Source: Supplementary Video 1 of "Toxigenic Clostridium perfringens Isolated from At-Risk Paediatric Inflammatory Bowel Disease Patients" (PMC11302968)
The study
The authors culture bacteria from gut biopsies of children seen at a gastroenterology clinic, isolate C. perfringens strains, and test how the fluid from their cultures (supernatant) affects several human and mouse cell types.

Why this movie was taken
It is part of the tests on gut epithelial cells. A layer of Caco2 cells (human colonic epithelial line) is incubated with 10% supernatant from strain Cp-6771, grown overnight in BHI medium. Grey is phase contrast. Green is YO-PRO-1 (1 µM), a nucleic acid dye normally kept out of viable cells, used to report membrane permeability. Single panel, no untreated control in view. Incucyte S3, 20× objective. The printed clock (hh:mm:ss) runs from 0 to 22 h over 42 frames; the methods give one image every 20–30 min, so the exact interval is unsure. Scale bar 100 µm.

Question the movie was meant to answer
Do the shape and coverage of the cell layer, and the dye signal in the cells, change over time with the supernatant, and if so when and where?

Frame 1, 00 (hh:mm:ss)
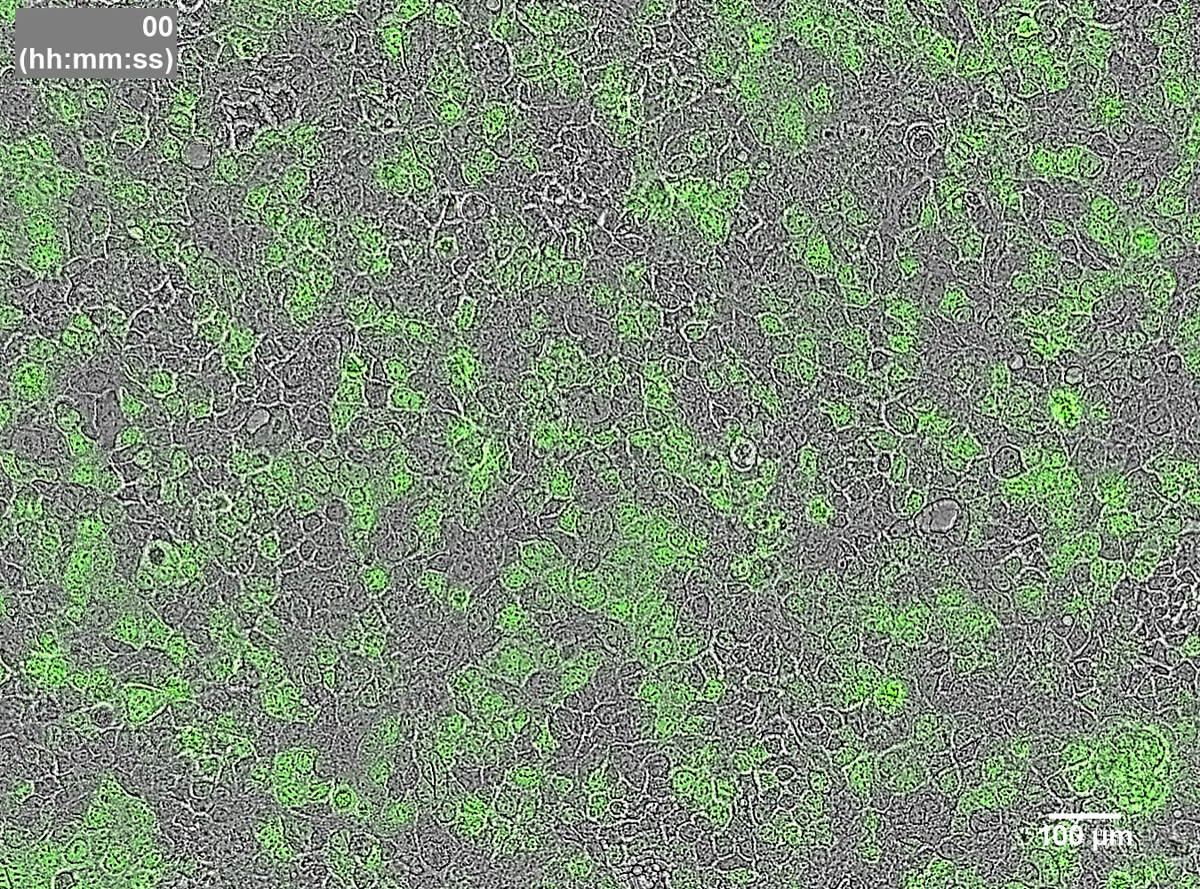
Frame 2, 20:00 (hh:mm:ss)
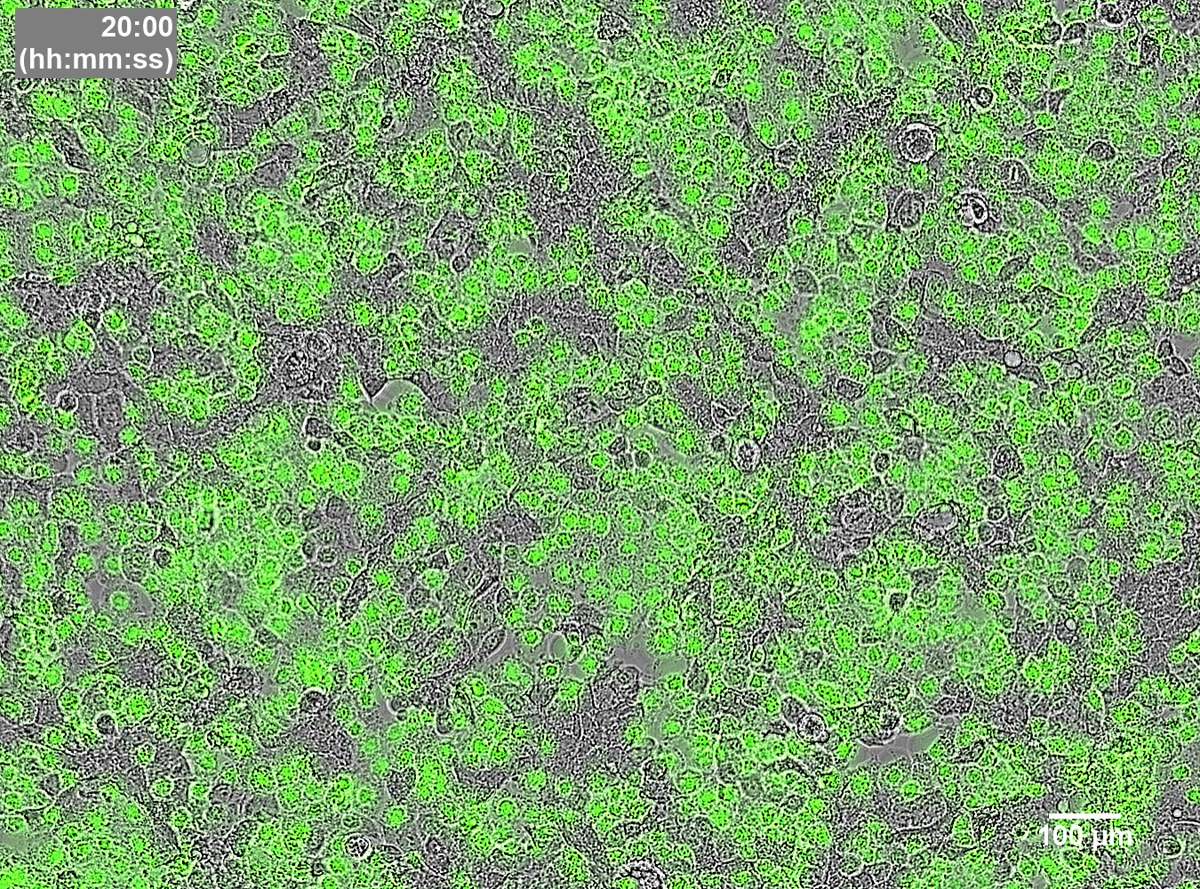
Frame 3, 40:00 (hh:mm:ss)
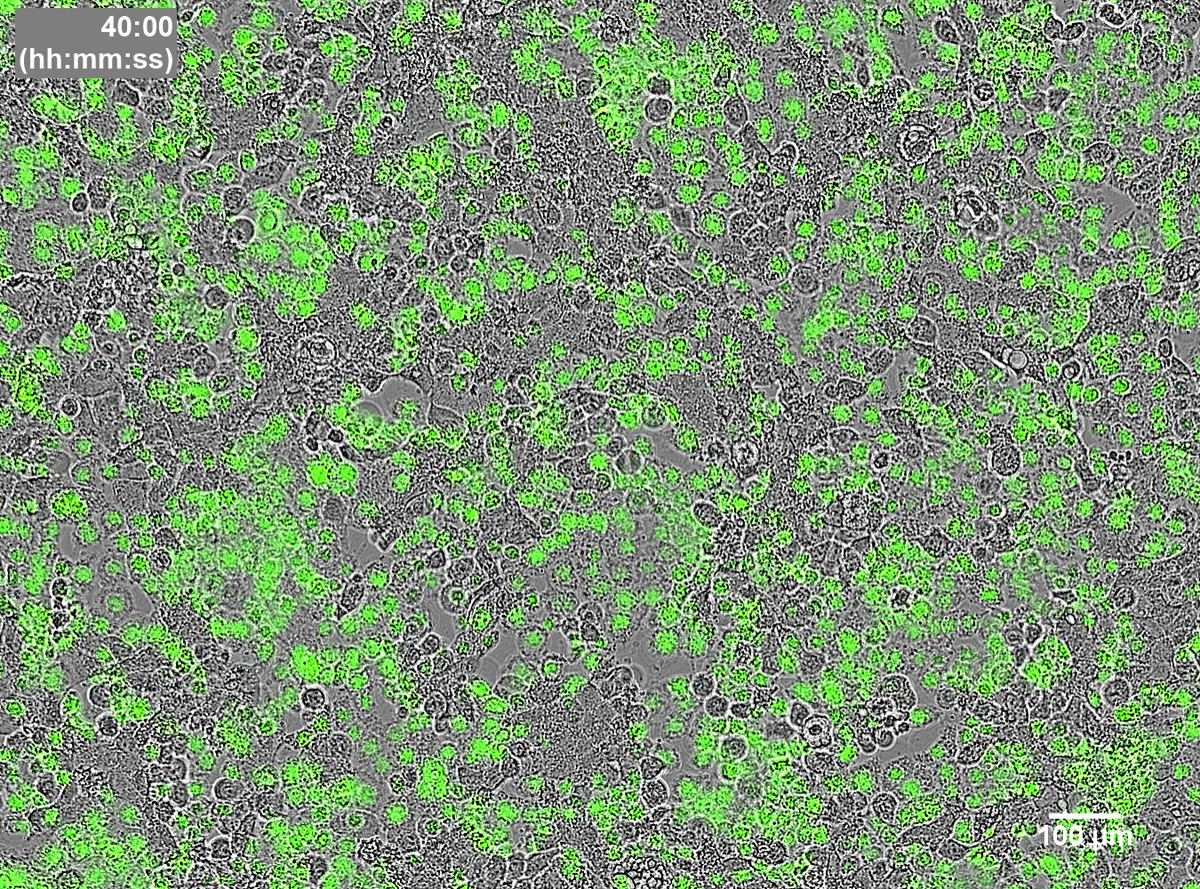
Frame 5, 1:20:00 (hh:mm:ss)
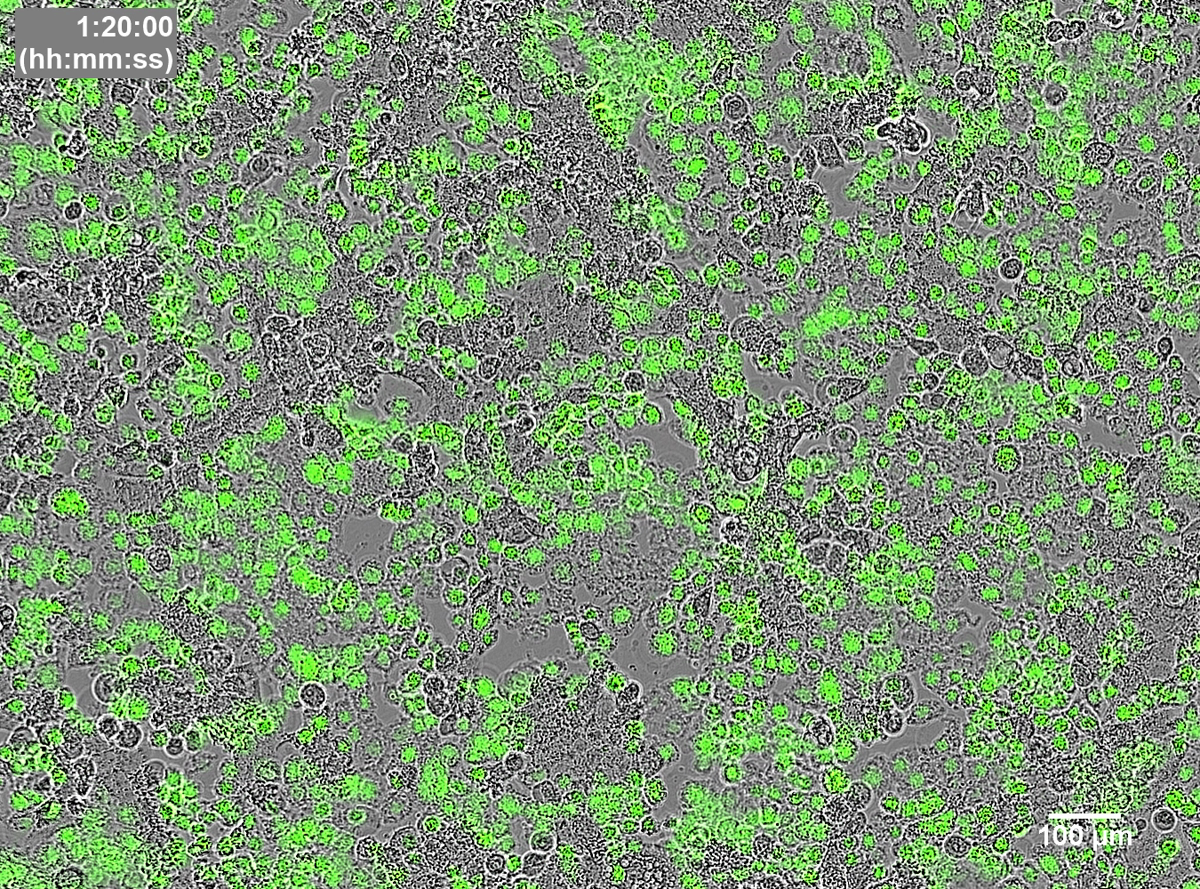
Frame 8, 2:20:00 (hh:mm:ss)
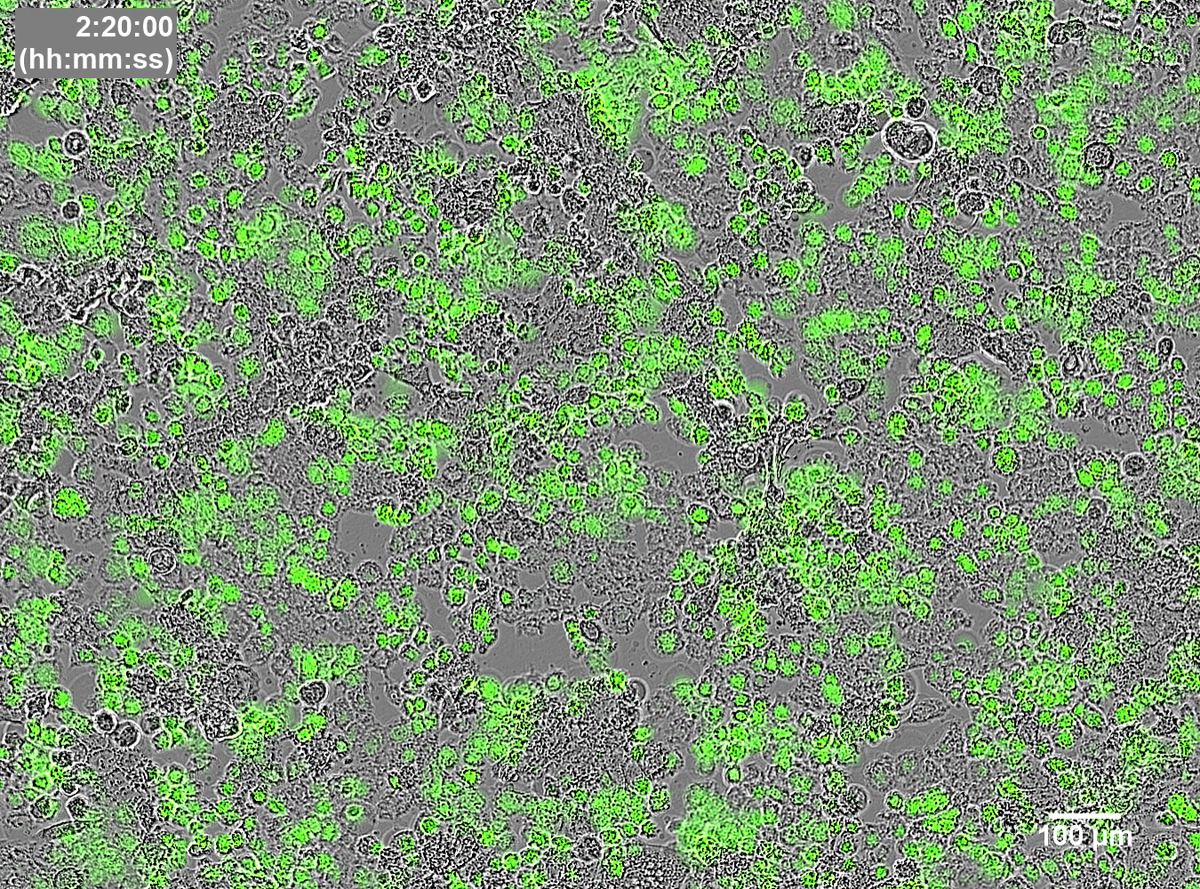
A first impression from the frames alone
Some patches lose nuclear signal within about an hour while adjacent ones keep it for a day. Seen: much of this area carries signal at 20 min, becomes blurred and weaker at 40–60 min, and is a granular carpet with few labelled nuclei from about 1:20. Neighbouring islands keep labelled nuclei for many hours. The notes explain the early field-wide drop as cytoplasmic RNA loss, but here nuclear signal also appears to go. Inference: nuclei may detach or be expelled, chromatin may be digested quickly, or these cells may have taken up dye transiently and resealed. If resealing occurred, dye-negative would not mean never injured.

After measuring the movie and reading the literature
Some dye-marked gut cell nuclei fade in place
In one field of gut cells exposed to a bacterial culture fluid, about a quarter of the nuclei that lit up with a damage dye lost the signal by two hours, mostly leaving cell material behind, so a dark cell late in this movie may have been a bright one earlier.

When Caco2 cells meet 10% Cp-6771 supernatant, most of the field takes up YO-PRO within 20 minutes. The first reader saw some of it go dark while neighbouring islands stayed bright. That is correct: in the named patch 11 of 18 labelled nuclear sites are below threshold by 2 h, while islands keep 14 of 14 and 7 of 8. The dark carpet just below the gap is different: it was never strongly labelled.

What cannot be tested comes first. No permanent DNA label, second dye or focal stack exists, so the fate of the DNA is inferred. My focus test covers 241 isolated nuclei lost at frames 6-13, not the earliest losses at frames 4-5.

Those 241 nuclei dim without widening, where computational defocus would widen them from 6 to about 10 px, and 190 of 233 take two to four frames. Retained nuclei keep their brightness over the early frames, so rescaling and bleaching do not explain the early loss. Loss is spread over the field: 296 of 1119 nuclei tracked from 40 min are gone by 2 h, with weak clustering. 'Some patches' is therefore too strong a description.

Where nuclei faded, material stays. At 7-9 h, of 351 early-loss sites 1% are bare, 51% dark and motionless, 6% dark and moving, and 34% green again or covered by neighbours. In the patch, successive phase frames correlate above 0.9, while the never-labelled carpet keeps changing at 0.3-0.5. Dark motionless sites had been brighter at 20 min than dark moving ones, 51 against 23. This favours inert remains over resealed cells, in line with LDH release near the Triton level at 2 h (Fig 5A). Against it: bare ground and green sites are also still, about a third of dark motionless sites had not been bright, and 26% of dark moving sites had, so some recovery remains possible.

Digestion by a bacterial, serum or cell nuclease, or leakage of chromatin, would fit. Expulsion or float-off is the main rival, especially for the earliest losses. Supplementary Fig 13 shows the bulk signal falling further with parent supernatant than with the plc mutant or purified PFO, a hint only, because the readout divides by shrinking cell area.

The paper plots the bulk fall but does not discuss it, and takes dye-negative shrivelled cells with ATP as viability. Here, late dye-negative is a mixture. That qualifies the dye half of the inference and leaves ATP untouched. Dead cells losing DNA stain is known elsewhere (PMC8310316). One well, one field, compressed overlay. Decisive test: histone or permanent DNA label plus a second impermeant dye at 2 h, with and without nuclease inhibition.

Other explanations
1. Nuclei expelled, or upper dead cells floating off a lower layer (23%). For: the first hour has much rounding and movement, 20-min sampling, and the earliest losses (frames 4-5) were not width-tested. Against: 5 of 233 scored later losses are single-frame; only 1% of early-loss sites are bare at 7-9 h.
2. Transient uptake and resealing (10%). For: PFO-damaged HeLa recover (PMC6669444); Caco2 ATP at 20-24 h only modestly reduced; 26% of dark moving sites had been bright. Against: LDH release at 2 h near Triton; established expectation that bound nuclear dye does not leave quickly; early-loss sites are mostly frozen, not moving.
3. Focus change (5%). Against: no widening in 241 nuclei, in-focus neighbours. For: untested for frames 4-5, and some patch nuclei look blurred at frame 3.
4. Display scaling or bleaching (3%). Against: 416 retained nuclei hold intensity early. Their slow fall after frame 8 could include bleaching.
5. Dye redistribution or competition (4%). A shared drop in neighbours would be expected and is not seen; not tested directly.

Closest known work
Nearest: PMC8310316 (opened): live plaque imaging reports loss of Hoechst chromatin staining in zones of late, membrane-permeable dead cells. Same: dead cells lose a DNA stain. Differs: virus, permeant dye, slower, and the impermeant dye stays.
PMC11302968 (source, opened): plots the bulk decline, does not resolve or explain it.
PMC6669444 (opened): PFO on HeLa, PI-positive fraction returns to control over 12-24 h after washout, read as resealing. Differs: sublytic, washed out, samples stained separately.
PMC6356533 (opened): PFO/SLO kinetics; sublytic cells take up small amounts of TO-PRO3; no nuclear dye loss in passages read.
PMC5682879 (opened): permeable pyroptotic cells stop moving and lose cytosolic protein; no nuclear dye loss in passages read.
PMC5156305, PMC4448169 (opened): no relevant passage on keyword search.
PMC9959986 (not opened, abstract only): nuclease and serum digest synthetic chromatin.
Left as new: the early per-nucleus loss of an impermeant dye within 1-2 h in Caco2 with this supernatant, and the bright history of many late dark sites.

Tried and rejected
Nearest-peak linking had a chance match of 0.34-0.39 at 10 px, so mutual-nearest tracking and isolated nuclei were used. RMS radius in a fixed disc discriminates poorly; replaced by half-width with a blur control. That test starts too late to include losses at frames 4-5, a gap not filled. Correlation from frame 7 to later frames decays everywhere (0.05-0.10 at frame 42), so the carpet drifts slowly and only frame-to-frame persistence is used; bare ground also scores high (0.85). A strong patch effect was not upheld. The organoid movie failed as a retention control. Ten searches found no report of C. perfringens supernatant removing nuclear dye from permeabilised epithelium; an eleventh was refused.

